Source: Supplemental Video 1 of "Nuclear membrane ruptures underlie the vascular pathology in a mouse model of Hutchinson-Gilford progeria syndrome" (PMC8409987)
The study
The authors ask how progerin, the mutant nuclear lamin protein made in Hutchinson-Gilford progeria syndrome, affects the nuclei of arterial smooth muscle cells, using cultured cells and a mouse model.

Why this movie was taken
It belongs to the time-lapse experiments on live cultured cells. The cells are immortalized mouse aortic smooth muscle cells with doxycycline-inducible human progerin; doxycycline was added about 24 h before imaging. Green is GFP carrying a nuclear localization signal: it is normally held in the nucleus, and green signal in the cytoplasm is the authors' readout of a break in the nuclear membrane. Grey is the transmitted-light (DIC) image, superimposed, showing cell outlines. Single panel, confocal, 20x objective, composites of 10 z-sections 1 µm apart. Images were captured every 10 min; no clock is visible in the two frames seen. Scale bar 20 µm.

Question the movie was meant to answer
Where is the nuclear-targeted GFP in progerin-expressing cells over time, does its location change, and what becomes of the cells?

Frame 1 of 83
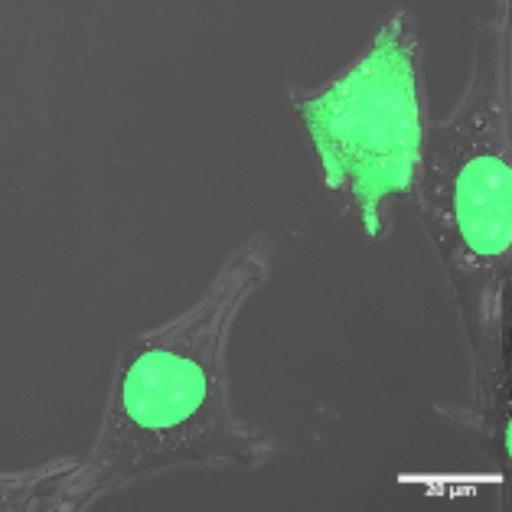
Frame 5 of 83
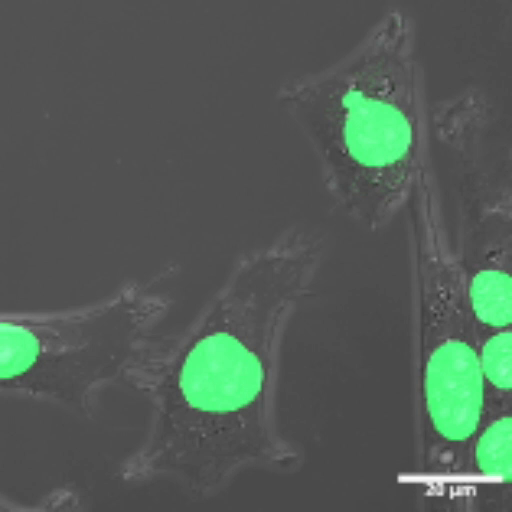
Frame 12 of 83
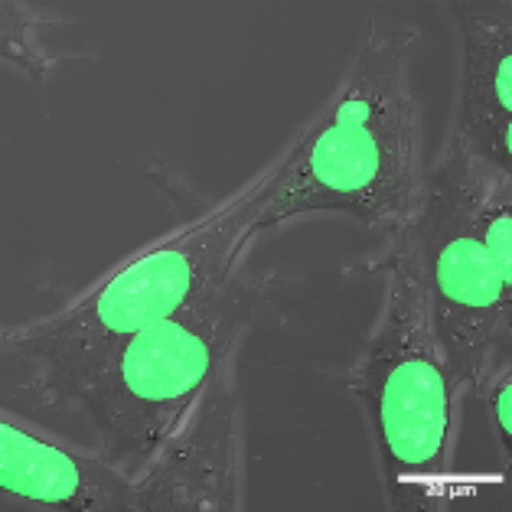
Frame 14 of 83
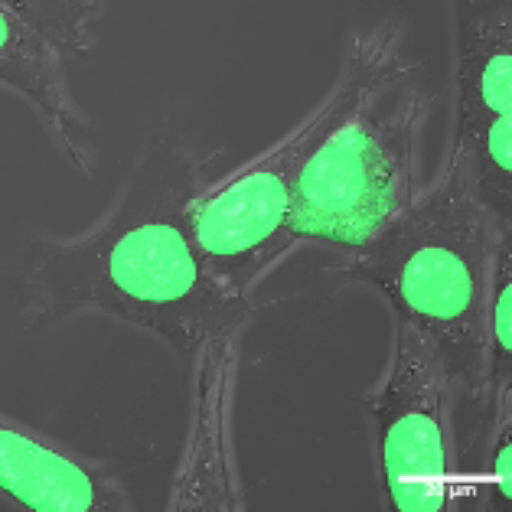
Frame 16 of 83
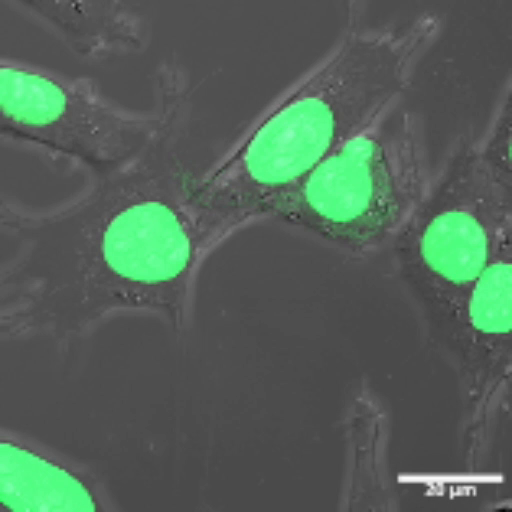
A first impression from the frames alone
Rupture and repair recur at a loosely regular interval, as if re-import itself recharges the nucleus for the next break. New leaks begin between sampled frames at roughly 5-8, 12-14, 16-17, 19-22, 26-28, 29-31, 36-38, 40-43, 47-49, 52-54 and 57-59. That is about one every 3-7 frames, or 30-70 min at the stated interval. A leak usually starts soon after the cytoplasm is nearly cleared, and the clear state rarely lasts long. This looks more like a relaxation cycle than isolated accidents. One inferred mechanism: resealing and importin-driven uptake restore nuclear protein content and colloid pressure, which re-inflates a weak lamina patch until it yields. A simpler reading is that a leak can only be counted after the previous one clears, so clearance imposes a dead time that makes random breaks look regular.

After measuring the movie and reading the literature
A damaged nucleus leaks and reseals repeatedly
One progerin-expressing muscle cell leaked and took back its nuclear protein about a dozen times in eleven hours, at gaps that may be slightly more even than chance, and this movie cannot tell whether refilling the nucleus sets off the next leak.

The tests that would decide the mechanism cannot be run here. Nuclear GFP is saturated on display, sampling is every 10 minutes, one cell supplies the intervals, and import was never slowed. The recharge idea is therefore untested, neither shown nor refuted.

What is seen is clear. One blebbed, progerin-expressing smooth muscle cell spilled nuclear GFP and took it back with 12 onsets between frames 6 and 59, after a leak already open at frame 1. The 11 intervals were 2-8 frames, mean 4.8, about 50 minutes. Signal roughly halved per frame during clearing, and clear spells before the next leak lasted 1-3 frames. A second cell at the edge leaked about four times before rounding.

Whether the timing is regular is marginal. There is no autocorrelation peak. Memoryless ruptures with clearance time were usually less even than this cell, but matched its evenness in about 6-20% of matched runs in most settings. One slow-rate setting gave 0 of 29. Without hand recoding of three saturated frames, matches fell to 0-6%. Clear spells as short as those seen were also rare under memoryless rupture, 1-5%. These results count against my preferred account, that clearance time largely sets the spacing.

Evidence on mechanism is mixed. Raw nuclear area rose before only 4 of 11 onsets, but clear-to-clear pairs rose in 5 of 6 and a leak-adjusted measure rose in 10 of 11. The adjustment partly builds in that rise, and area drifts upward anyway, so swelling is undecided. Two of 12 leaks began before clearance, which argues against a strict recharge cycle. Mechanical triggering gained no support either: displacement, rotation and nuclear shape change were no larger at onsets, though registration was poor.

The pattern cannot be extended to other cells. In Video 3 one cell stayed leaky for 32 frames, and none of six inspected tracks gave a clean cycle. Automated tracking was contaminated.

The source paper already reports repetitive rupture, shows this cell hourly in Figure 1E, and counts ruptures per cell in Figures 1G and S1E. KASH2 reduces ruptures in progerin cells (Figure 2D-E), which supports load in general but not the timing here. The nearest paper opened, PMC4962089, found up to 15 ruptures in one lamin A/C-null cell and called them stochastic. Repeated rupture is therefore known. What remains is a modest lead on interval evenness, from one cell chosen by the authors.

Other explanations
1. Import-driven recharge (relaxation cycle), about 20%. For: CV 0.36; short clear spells; new influx after 10/18 clear against 13/47 leaky frames, Fisher p 0.046 at one threshold, 0.09-0.14 at three others; regular renewal models fit better (k=8: as even in 14-54%); projected area rose in 5 of 6 consecutive clear-clear pairs, though only some precede a leak and area drifts upward through the movie; after adjusting for leak, area rose before 10 of 11 onsets, but the adjustment itself adds area as the leak clears, and most changes are below the residual SD of 174. Against: raw tight area rose before only 4 of 11 onsets (4 of 11 also with the looser mask), a measure biased towards falling if leak inflates the mask; 2 of 12 leaks start uncleared; previous interval does not predict leak size (rho -0.26, p 0.47). Swelling is therefore undecided. Nuclear content and pressure were not measured and import was not slowed.
2. Poor seal reopening soon after repair, about 15% as sole cause. Fits short clear spells and multi-frame influx (6-9, 42-45). Not separable from rival 1.
3. Contraction concentrating GFP rather than new leakage, under 5% for the series. It may contribute at 43-45.
4. Display or focus artefact, under 3%: most neighbouring nuclei show no matching cytoplasmic signal.

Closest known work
Nearest: PMC4962089 (opened), Robijns 2016. Lmna-null fibroblasts, about 2 ruptures per nucleus in 15 h, up to 15 in one cell; occurrence called stochastic; recovery half-time 54 ± 44 min, partly scaling with severity; actomyosin block lowers frequency. Same: many ruptures in one cell and recovery linked to severity. Differs: lamin A/C loss, not progerin; no interval regularity in passages read. What is left as new: only a possible excess evenness of intervals in one progerin cell.
PMC13761373 (opened): blebs form first and are persistent rupture sites, 2.2-4.6 ruptures per bleb; no interval distribution in passages read.
PMC7529418 (opened): repeated rupture-repair cycles in lamin B1-null neurons, mean duration 2.9 h; about 30 min in lamin A-expressing triple-knockout fibroblasts.
PMC13618999 (opened): review; whether the envelope fully recovers after resealing is open.
PMC8657813 (abstract only): ESCRT/BROX counteract LINC force during repair.
De Vos 2011 is cited by PMC4962089; not returned by search and not read.

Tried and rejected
- Ring mean as leak signal: fails when cytoplasm saturates (1, 8-9, 43-45).
- Autocorrelation: no period.
- Nuclear area as swelling proxy: raw 4 of 11 rises, leak-adjusted 10 of 11, clear-clear pairs 5 of 6; contradictory and undecided.
- Motion, rotation and shape change at onsets: no excess, with unreliable background registration. Cell-body shape was not measured.
- Previous interval against next leak size: rho -0.26, p 0.47.
- Automated tracking in Videos 2 and 3: too contaminated for intervals.
- Not possible here: unsaturated nuclear signal, finer sampling, many cells, slowed import.

